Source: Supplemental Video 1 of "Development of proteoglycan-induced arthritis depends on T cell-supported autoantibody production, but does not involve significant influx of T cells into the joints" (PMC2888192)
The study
The authors transfer fluorescently labelled lymphocytes from BALB/c mice with proteoglycan-induced arthritis (a model of rheumatoid arthritis) into SCID mice of the same background, and use in vivo two-photon microscopy to follow the donor cells in the ankle joints and joint-draining lymph nodes.

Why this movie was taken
It images donor cells in the popliteal (ankle-draining) lymph node of a living, anaesthetised SCID recipient on day 7 after transfer. Red: donor T cells (CellTracker Red, CMTPX). Green: donor non-T cells, about 90% B cells (CellTracker Green, CMFDA), mixed T to non-T at 1:2. Light blue: autofluorescent subcapsular sinus macrophages. Single panel, 85 frames. Z series were acquired; stated imaging depth 87 µm, time elapsed 9.5 min. Successive frames therefore probably differ in depth as well as time; the exact step is not stated. No clock or scale bar is visible; the usual setting in the paper is 0.589 µm per pixel (field about 300 µm).

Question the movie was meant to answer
Where in the lymph node are the donor T and non-T cells, and what are their shape and movement?

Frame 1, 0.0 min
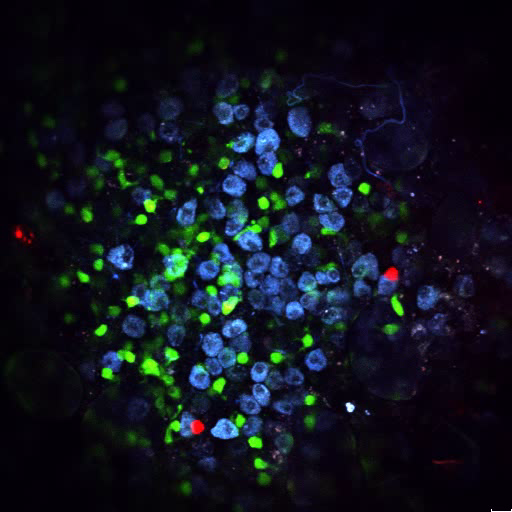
The popliteal lymph node filters lymph from the ankle, and this view lies near its capsule, where subcapsular sinus macrophages catch lymph-borne material and can pass antigen to B cells. SCID mice lack their own T and B cells, so labelled lymphocytes here come from the arthritic donor. In normal nodes, lymphocytes enter mainly through high endothelial venules, then CCR7 ligands draw T cells into the deeper paracortex, while CXCL13 draws B cells into follicles under the sinus. The movie tests whether that zoning and motility exist in a node being repopulated.

On day 7, non-T cells, probably mostly B cells, already populate this superficial zone. They lie among and around clustered macrophages, whose dark nuclei and bulky bodies, roughly twice a lymphocyte's width, stand out. Many non-T cells are round, but some are elongated or bear short processes, suggesting that some are crawling. Only two intact T cells are obvious, both rounded and beside macrophages; the rest may lie deeper, or have diluted their dye by dividing. A few macrophages carry CMFDA signal, perhaps from engulfed donor material or from cells overlapping in depth. Large, faint, round profiles at the margin are probably adipocytes outside the node. One frame cannot establish movement.

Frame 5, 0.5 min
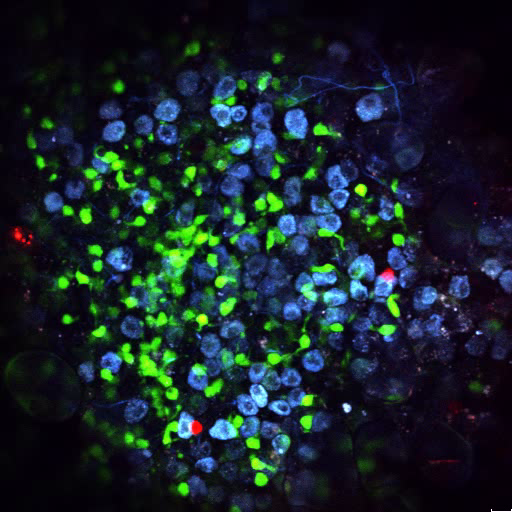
The donor non-T cells are packed more densely just beneath the macrophage layer than among its outermost cells, as expected if B cells gather in the superficial cortex where follicles form. This is probably a step deeper rather than an influx: most recognisable cells keep their positions while additional ones sharpen around them. An abrupt brightening of every signal at the end of this interval exaggerates the gain in non-T cells but does not explain it, since their number was already climbing. Macrophages in the central cluster fade as others come into focus around the edge, which suggests that the sinus layer curves over a domed node surface.

Several non-T cells now show polarised shapes. One pressed against a macrophage has a thin, curved tail more than a cell diameter long, perhaps the trailing uropod of a crawling lymphocyte. The tail emerges progressively while the body stays put, so focus could have revealed it, and neither migration nor arrest is established.

No new intact T cell becomes obvious. The two rounded ones remain beside their macrophages, though one is fading, probably as focus passes below it.

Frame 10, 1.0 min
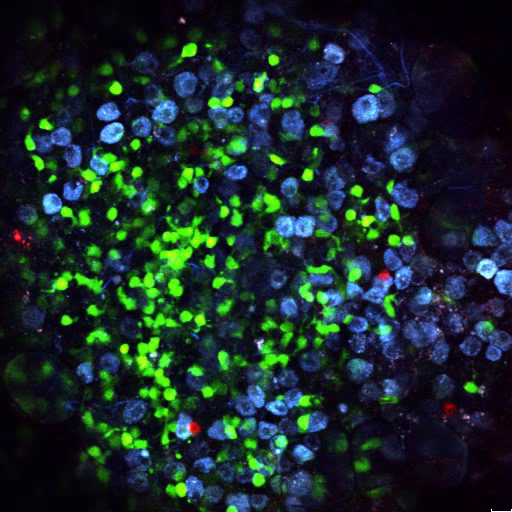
The donor non-T cells now form a nearly continuous population beneath the macrophage layer, strengthening the case that B cells occupy the superficial cortex. This still looks like a change of depth: central macrophages dim, non-T cells sharpen in their place, and macrophages crowd into view along one flank. The fine fibres, probably capsular, retreat outward, fitting a domed surface.

Most recognisable non-T cells shift only slightly, and together, which suggests tissue drift. The tailed cell fades in place, so its tail gives no evidence of migration. Slow crawling is not excluded: in other nodes B cells average about 6 µm per minute, less than half a cell diameter over this interval.

Both rounded T cells still abut their macrophages across these planes, making chance overlap less likely, although signalling contact is unproven. Another CMTPX-positive body sharpens near the flank macrophages, and a faint one appears deeper. The speckled CMTPX body at the margin is probably a dying cell or engulfed fragments.

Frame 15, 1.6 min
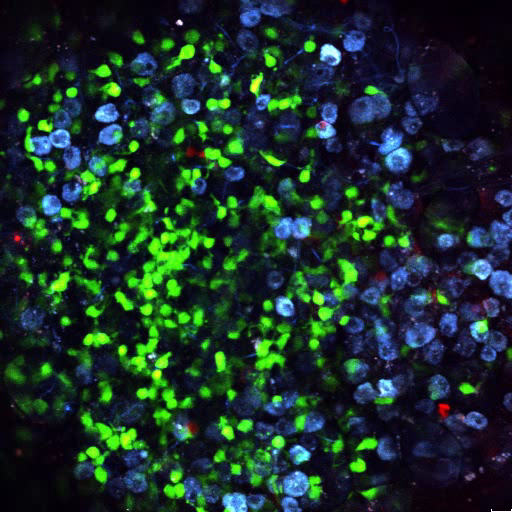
The donor non-T cells, probably mostly B cells, now dominate the node's centre and reach farther toward its margins, while most macrophages lie around them. Because cells sharpen in place, this still reads as a deeper slice through a domed cortex. Non-T cells also sharpen beneath the marginal round profiles, which fits adipocytes resting over the node's shoulders.

Recognisable lymphocytes and macrophages shift together by only a small amount, so no cell clearly migrates. Several non-T cells are nevertheless polarised, including a spindle-shaped one with a thin process, compatible with slow crawling or squeezing through the stromal network.

Both macrophage-associated T cells fade, one along with its partner, as expected if focus has passed below them. A deeper CMTPX-positive body becomes clearer among the non-T cells, perhaps two adjoining T cells, and the one near the flank looks angular rather than round. T cells thus remain rare here. A CMTPX patch now overlies one macrophage, possibly engulfed donor material, though overlap is possible.

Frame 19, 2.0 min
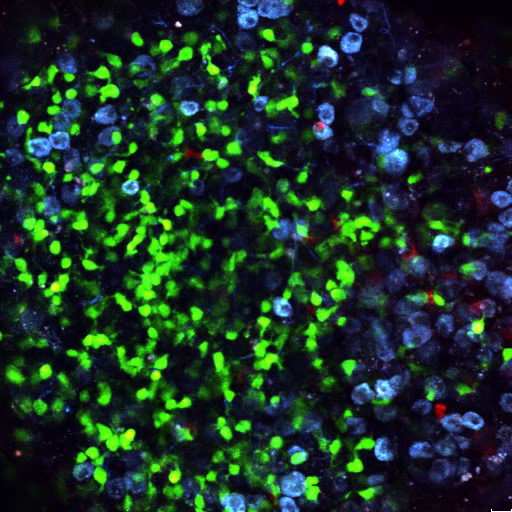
Focus is now passing through the flank macrophages and revealing donor non-T cells on their inner side. Beneath one macrophage that had carried a hazy CMFDA signal, a compact non-T cell sharpens as the macrophage fades. Another emerges under a neighbour nearby. For these two, the earlier suggestion of engulfment now looks less likely than a lymphocyte lying against or just below the macrophage. In other nodes, subcapsular sinus macrophages hand captured antigen to follicular B cells across this interface, but transfer is not visible here.

A third non-T cell extends a thin process beside its fading macrophage, yet its body stays in place. Recognisable cells share a drift of only a couple of micrometres, so crawling remains unproven.

T cells are still sparse. The angular one by the flank persists, while thin, irregular CMTPX-positive strands sharpen between macrophages, perhaps squeezed T cells or cell remnants. The CMTPX patch on the upper macrophage stays with it across these planes, favouring attachment or uptake over chance overlap.

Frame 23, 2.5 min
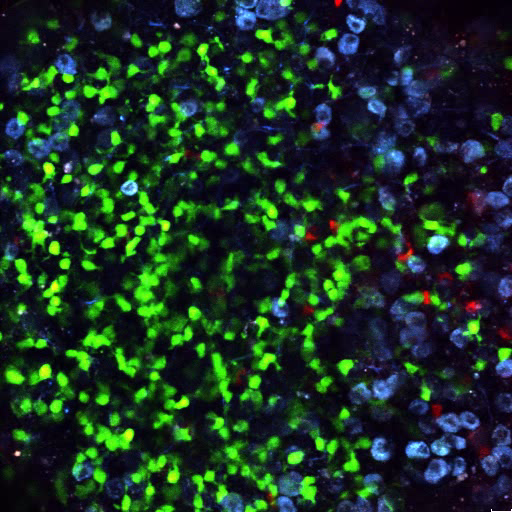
Donor T cells are becoming more evident at the deeper edge of the non-T population, beside the flank macrophages. Two faint patches sharpen in place into compact CMTPX-positive bodies, and others strengthen nearby, so this is more likely deeper focus than arrival. Several of the thin strands noted earlier now look more like intact, squeezed T cells than remnants. Their position could mark a follicle border or interfollicular zone, where T cells in normal nodes meet B cells, but no mature zoning is established.

One T cell stays wedged between two non-T cells throughout, suggesting close apposition; antigen-specific contact cannot be inferred. A nearby branched CMFDA-positive cell shows additional processes while its body stays put. It also carries some CMTPX-channel signal, so it may be a dendritic cell or phagocyte rather than a B cell, although spillover between channels is possible.

Recognisable cells still drift together, without clear migration.

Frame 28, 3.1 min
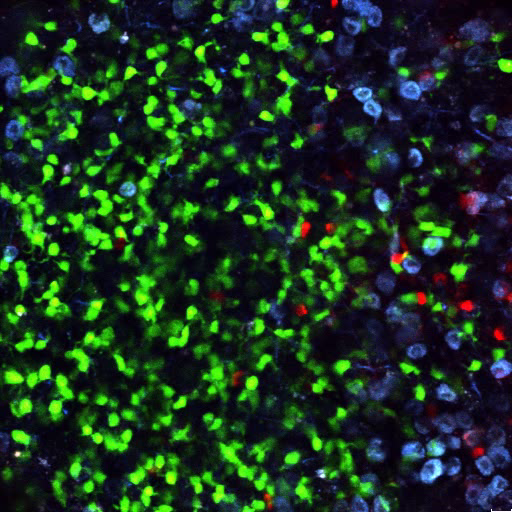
Donor T cells are resolving into a sparse band of intact, mostly compact cells beside and among the flank macrophages, strengthening the idea of a T-cell-containing border to the non-T zone. They brighten and sharpen in place, so this again fits deeper focus rather than arrival. The angular T cell now shows a compact body pressed between a non-T cell and a macrophage, and the T cell beside the elongated non-T cell keeps that contact. Such persistence suggests stable apposition, but crowding could explain it without antigen recognition.

T cells are not confined to the flank: faint CMTPX-positive bodies strengthen within the non-T population, so any zoning is incomplete at this depth.

The branched CMFDA-positive cell loses most of its processes while its body holds position, so their earlier appearance was probably a focus effect. Its CMTPX-channel signal also falls steeply while its CMFDA stays strong, which favours spillover from a very bright cell over uptake of T-cell material. Flank neighbours share a drift of about 3 µm, with no clear independent migration.

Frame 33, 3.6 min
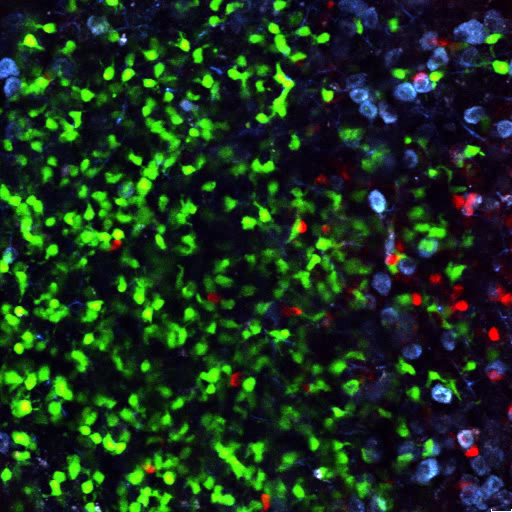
The donor T cells now extend along the flank as well-defined bodies among the macrophages, with several more sharpening there in place, so the T-cell-containing border strengthens as focus deepens. It remains leaky: two CMTPX-positive bodies within the non-T population also sharpen where they were faint, one beside a non-T cell. Another T cell near the flank changes from compact to elongated while staying near its place, which could be slow crawling or a new optical section through it.

In the lower flank, a macrophage fades as a compact non-T cell replaces its hazy CMFDA signal, again favouring a lymphocyte lying against or beneath it over engulfment. A neighbouring macrophage sharpens alongside a CMFDA-positive cell with thin, branched processes. This may be a B cell squeezed around it, or a dendritic cell among the non-T donors.

One macrophage keeps a CMTPX-positive rim next to a compact T cell, compatible with uptake or overlap. Flank cells shift by about 3 µm toward the non-T zone, but those on the far side by only about 1 µm. T cells, non-T cells and macrophages at the same place shift alike, so the tissue or its image is shifting, and migration remains unproven.

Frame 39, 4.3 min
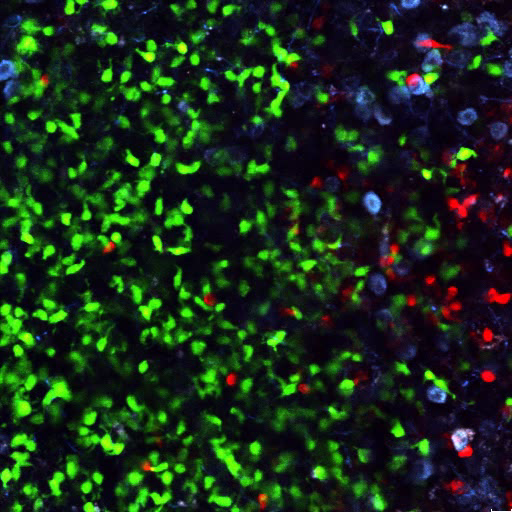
Donor T cells are becoming the prominent lymphocytes along the flank as its macrophages fade, so this deeper plane probably lies within a T-cell-containing border below the sinus. Clustered T cells sharpen in place, while others stay scattered among non-T cells, leaving segregation incomplete.

One flank macrophage with a CMTPX patch gives way to a compact T cell, and a patch on an upper-flank macrophage becomes a rounded, cell-sized body. A T cell lying against or beneath the macrophage explains both better than uptake. The more central macrophage that carried a small patch earlier differs: its patch fades away without a separate T cell emerging, so attached or engulfed material remains possible there. Another T cell nearer the upper margin shows a tapered process beside its macrophage, a polarised shape compatible with crawling.

Within the non-T zone, elongated and crescent-shaped cells border dark gaps, perhaps moulded around unlabelled stroma, vessels or host cells. The T cell and its elongated non-T neighbour fade together, supporting their shared depth. All cell types again shift together, by about 3.5 µm on the flank and 1 µm on the far side, without clear independent migration.

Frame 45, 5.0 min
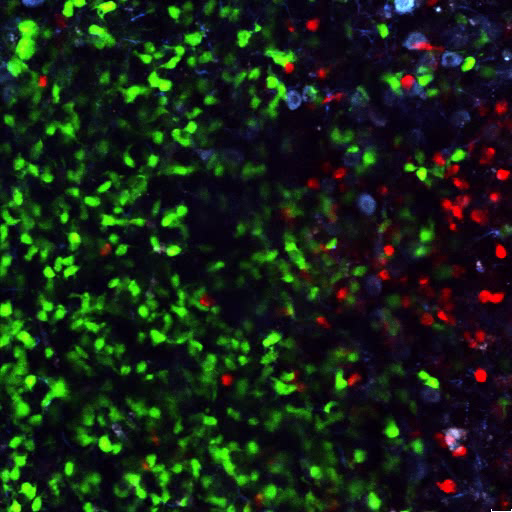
The donor T cells now make up a dense flank population, with several more sharpening in place where haze or macrophages lay. This further supports a T-cell-rich border beneath the sinus, perhaps leading into the interfollicular cortex or paracortex. Non-T cells thin out toward it but still mix with T cells along the transition, so the two compartments are distinct yet leaky: more than half of a T cell's five nearest donor neighbours are T cells, although T cells make up only about a sixth of the donor cells in this plane.

The upper-flank T cell stays sharp and round as its macrophage fades, further weakening uptake in favour of a lymphocyte beneath it. The neighbouring T cell keeps its tapered process without advancing, and a slender T cell sharpens beside newly focused macrophages, so polarised shape alone still does not show crawling. Another T cell sharpens against a non-T cell at the transition, probably apposed.

The ring of non-T cells partly dissolves while a larger unlabelled gap beside it widens, compatible with a vessel, stroma or host cells. The shared shift is again about 3.5 µm on the flank and 1 µm on the far side.

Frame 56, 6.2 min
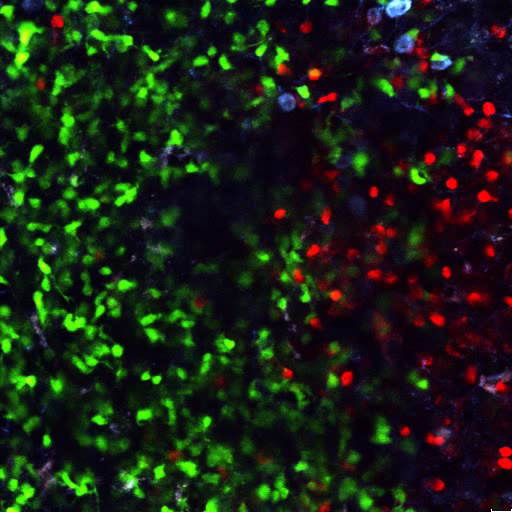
The donor T cells now fill the cortex from the flank inward to the unlabelled gap, with non-T cells dominating the opposite side. New T cells sharpen in place, so deeper focus is exposing a broader T-cell-rich area, compatible with interfollicular cortex or outer paracortex; a step up in overall brightness adds a little to the apparent increase. Mixing persists at its border, and most T cells there look compact or only slightly elongated.

The unlabelled gap widens as the ring of non-T cells beside it fades, fitting a vessel, sinus or stroma, although shadowing from above could also darken it.

Among the non-T cells, irregular bodies and an elongated strand with signal in several channels sharpen, perhaps autofluorescent host phagocytes or stroma. Several non-T cells lie in a file above that strand, and one shows a long, thin process without clear advance; these may be cells aligned along a stromal path.

Upper-flank macrophages remain sharp, and a non-T cell now caps one, again suggesting apposition. Cells of every type shift together, by about 6 µm on the flank but only 2 µm on the far side, so the T-cell side's larger shift toward the non-T zone is not T-cell migration.

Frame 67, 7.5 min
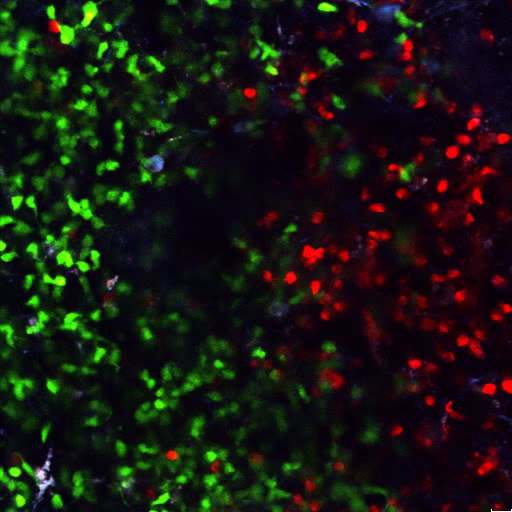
The donor lymphocytes now separate more clearly: T cells dominate the flank side of the unlabelled gap, while non-T cells, probably mostly B cells, dominate the other side. Many non-T cells that had mingled with T cells beside the gap fade in place, while more T cells sharpen, so a deeper slice explains this better than active sorting. The pattern fits a B-cell area bordering outer paracortex, although several T cells remain among the lower non-T cells.

Most upper-flank macrophages fade, but an irregular autofluorescent patch at the gap's edge resolves into a rounded macrophage-like cell touching a non-T cell. Another autofluorescent body, within the non-T zone, becomes branched, favouring a host phagocyte or dendritic cell over a lymphocyte.

A body carrying both dyes resolves only partly: a T cell separates from its side, but the remaining body still carries both signals. Its CMTPX is too strong for ordinary CMFDA spillover, so it could be a T cell and a non-T cell stacked in depth, or a phagocyte holding material from both. One non-T cell reveals a thin tail without its body advancing. Neighbours mostly drift together, leaving independent crawling unproven.

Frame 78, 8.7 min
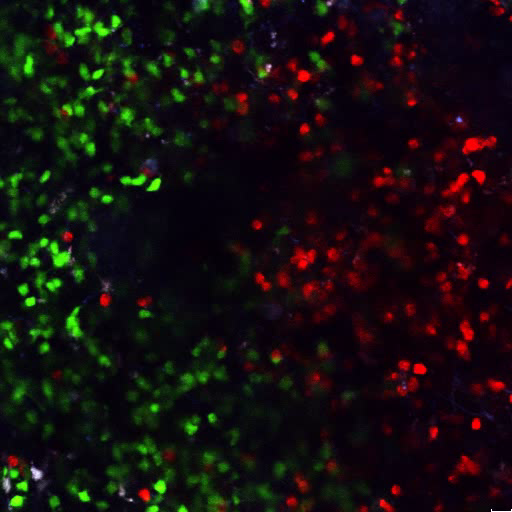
The donor T-cell territory now extends around the upper side of the unlabelled gap, where non-T cells fade and compact T cells sharpen in place. This strengthens the reading of deeper focus through outer paracortex beside a B-cell area. Non-T cells also thin out below the gap, though deeper light loss could contribute. Segregation remains incomplete: several T cells come into focus at the non-T edge, one beneath the fading macrophage-like cell there, with elongated non-T cells close by.

Within the T zone, one bright cluster resolves into several T cells around a dark centre, and lower on the flank others ring autofluorescent specks. In other nodes, T cells gather around dendritic cells, so an unlabelled host cell may sit at these centres, but crowding could explain both. Farther up, T cells form a short file, perhaps along a stromal fibre or vessel.

Most T cells look round, and they drift together by typically 6 µm, as non-T cells at the same place do, so independent crawling remains unproven.

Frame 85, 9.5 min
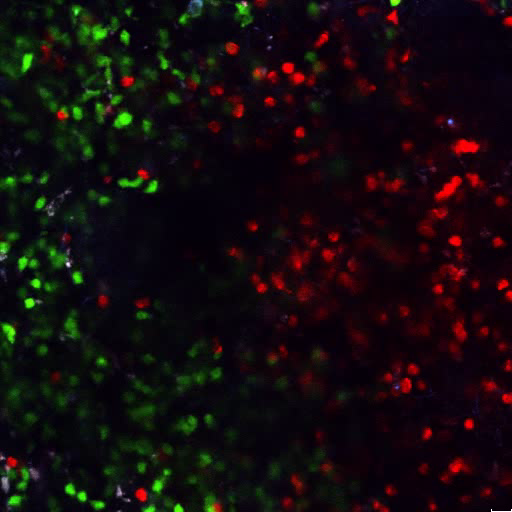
The donor lymphocytes end this pass in two leaky compartments: T cells in probable outer paracortex, and non-T cells, probably mostly B cells, across the unlabelled gap. About 86% of a T cell's five nearest donor neighbours are T cells, against 20% for a non-T cell, when T cells make up about 61% of the donor cells visible. Non-T cells thin out while more T cells sharpen in place above the gap and within the B-cell area, as expected from deeper focus. The macrophage-like cell at the gap's edge gives way to a compact T cell beside a row of non-T cells, confirming that this T cell lies beneath it.

Nearby, a branched autofluorescent strand emerges with elongated non-T cells along it, perhaps stroma or a host phagocyte. T cells still surround one autofluorescent speck, but the dark-centred cluster loses its ring, so crowding now explains that arrangement better.

T cells mostly stay compact and keep their places among neighbours. Over the whole pass, once the shared tissue shift is removed, T cells move at a median of about 0.8 µm per minute and 95% at under 2.6, no faster than neighbouring macrophages, so this is near the measurement limit. T cells in normal nodes average more than 10 µm per minute (PMC4865483). Most T cells seen here are therefore not crawling fast in the imaged plane, although slow or depthwise movement stays hidden.

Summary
The lymph node holds lymphocytes in layers beneath its lymph-sampling surface. In normal nodes, CXCL13 guides B cells to superficial follicles and CCR7 ligands guide T cells to the paracortex. By day 7, donor cells in this SCID node show a similar, leaky arrangement. The sequence reads mainly as one descending focus, probably about 1 µm per frame, because cells sharpen and fade in place.

At 0.0 min, subcapsular sinus macrophages lie among non-T cells, with only two obvious intact T cells. By 1.6 min, non-T cells, probably mostly B cells, fill the centre beneath the macrophages, which now lie mainly around the edge, as expected under a domed capsule. Non-T cells are most numerous around 3.6 min, with about 190 bodies in view against about 20 T cells. From 2.5 to 3.6 min, T cells appear among the flank macrophages. By 6.2 min they occupy the flank inward to an unlabelled gap. By 9.5 min, about 80 T cells dominate that side and extend around the gap, probably in outer paracortex, while sparser non-T cells remain opposite; light loss may exaggerate their thinning. Independent migration is never clear.

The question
The movie answers location fairly clearly, shape partly, and movement only for fast crawling. Non-T cells dominate the superficial cortex beneath the sinus macrophages (1.6–3.6 min). T cells become abundant deeper and to one side (6.2–9.5 min). At the end, T cells form 86% of a T cell's nearest donor neighbours but 20% of a non-T cell's. Without anatomical markers, "follicle" and "paracortex" are inferences.

Most cells of both kinds are compact: about 30% of clearly outlined T cells and 40% of non-T cells are longer than 1.5 times their width. Tails and branches are more conspicuous among non-T cells (0.5, 1.6 and 3.6 min).

All cell types shift together, up to about 5 µm per minute on the flank and under 2 on the far side, so that shift is not migration. Beyond it, T cells move at a median of 0.8 µm per minute and non-T cells at 1.1, no more than macrophages appear to. Normal-node averages exceed 10 for T cells (PMC4865483) and reach about 8 for B cells in popliteal nodes (PMC9627044). Fast crawling in the imaged plane is therefore uncommon, if the stated 9.5 min is evenly spread; slow or depthwise movement stays hidden. Cells may be arrested, or cooling, poor oxygenation or dye may slow them. Repeated volumes at fixed depths would settle motility.

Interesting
First, donor cells occupy partly separate zones in a node that lacked its own lymphocytes. Host stroma may retain positioning cues, or donor B cells may rebuild them through lymphotoxin. Zoning is likely; its cause is unknown. CXCL13 and CCL21 staining before and after transfer, with lymphotoxin or CCR7 blockade, would test this.

Second, many T cells remain bright with CMTPX on day 7, although lymphopenia often drives division. They may have divided little, or arrived late; cells that diluted their dye could be invisible, perhaps in the "empty" gap. I am moderately confident in the dye retention, not its cause. Genetically labelled donors, EdU and vessel labelling would distinguish these.

Third, non-T cells repeatedly lie against or beneath sinus macrophages, several resolving from hazy signal within them (2.0, 3.6 min). Apposition is likely; antigen transfer is speculative. Lymphotoxin from B cells normally maintains these macrophages (PMC6413714), so donor B cells might also sustain the layer. SCID nodes without transfer, labelled antigen and a chance-contact model would test both.

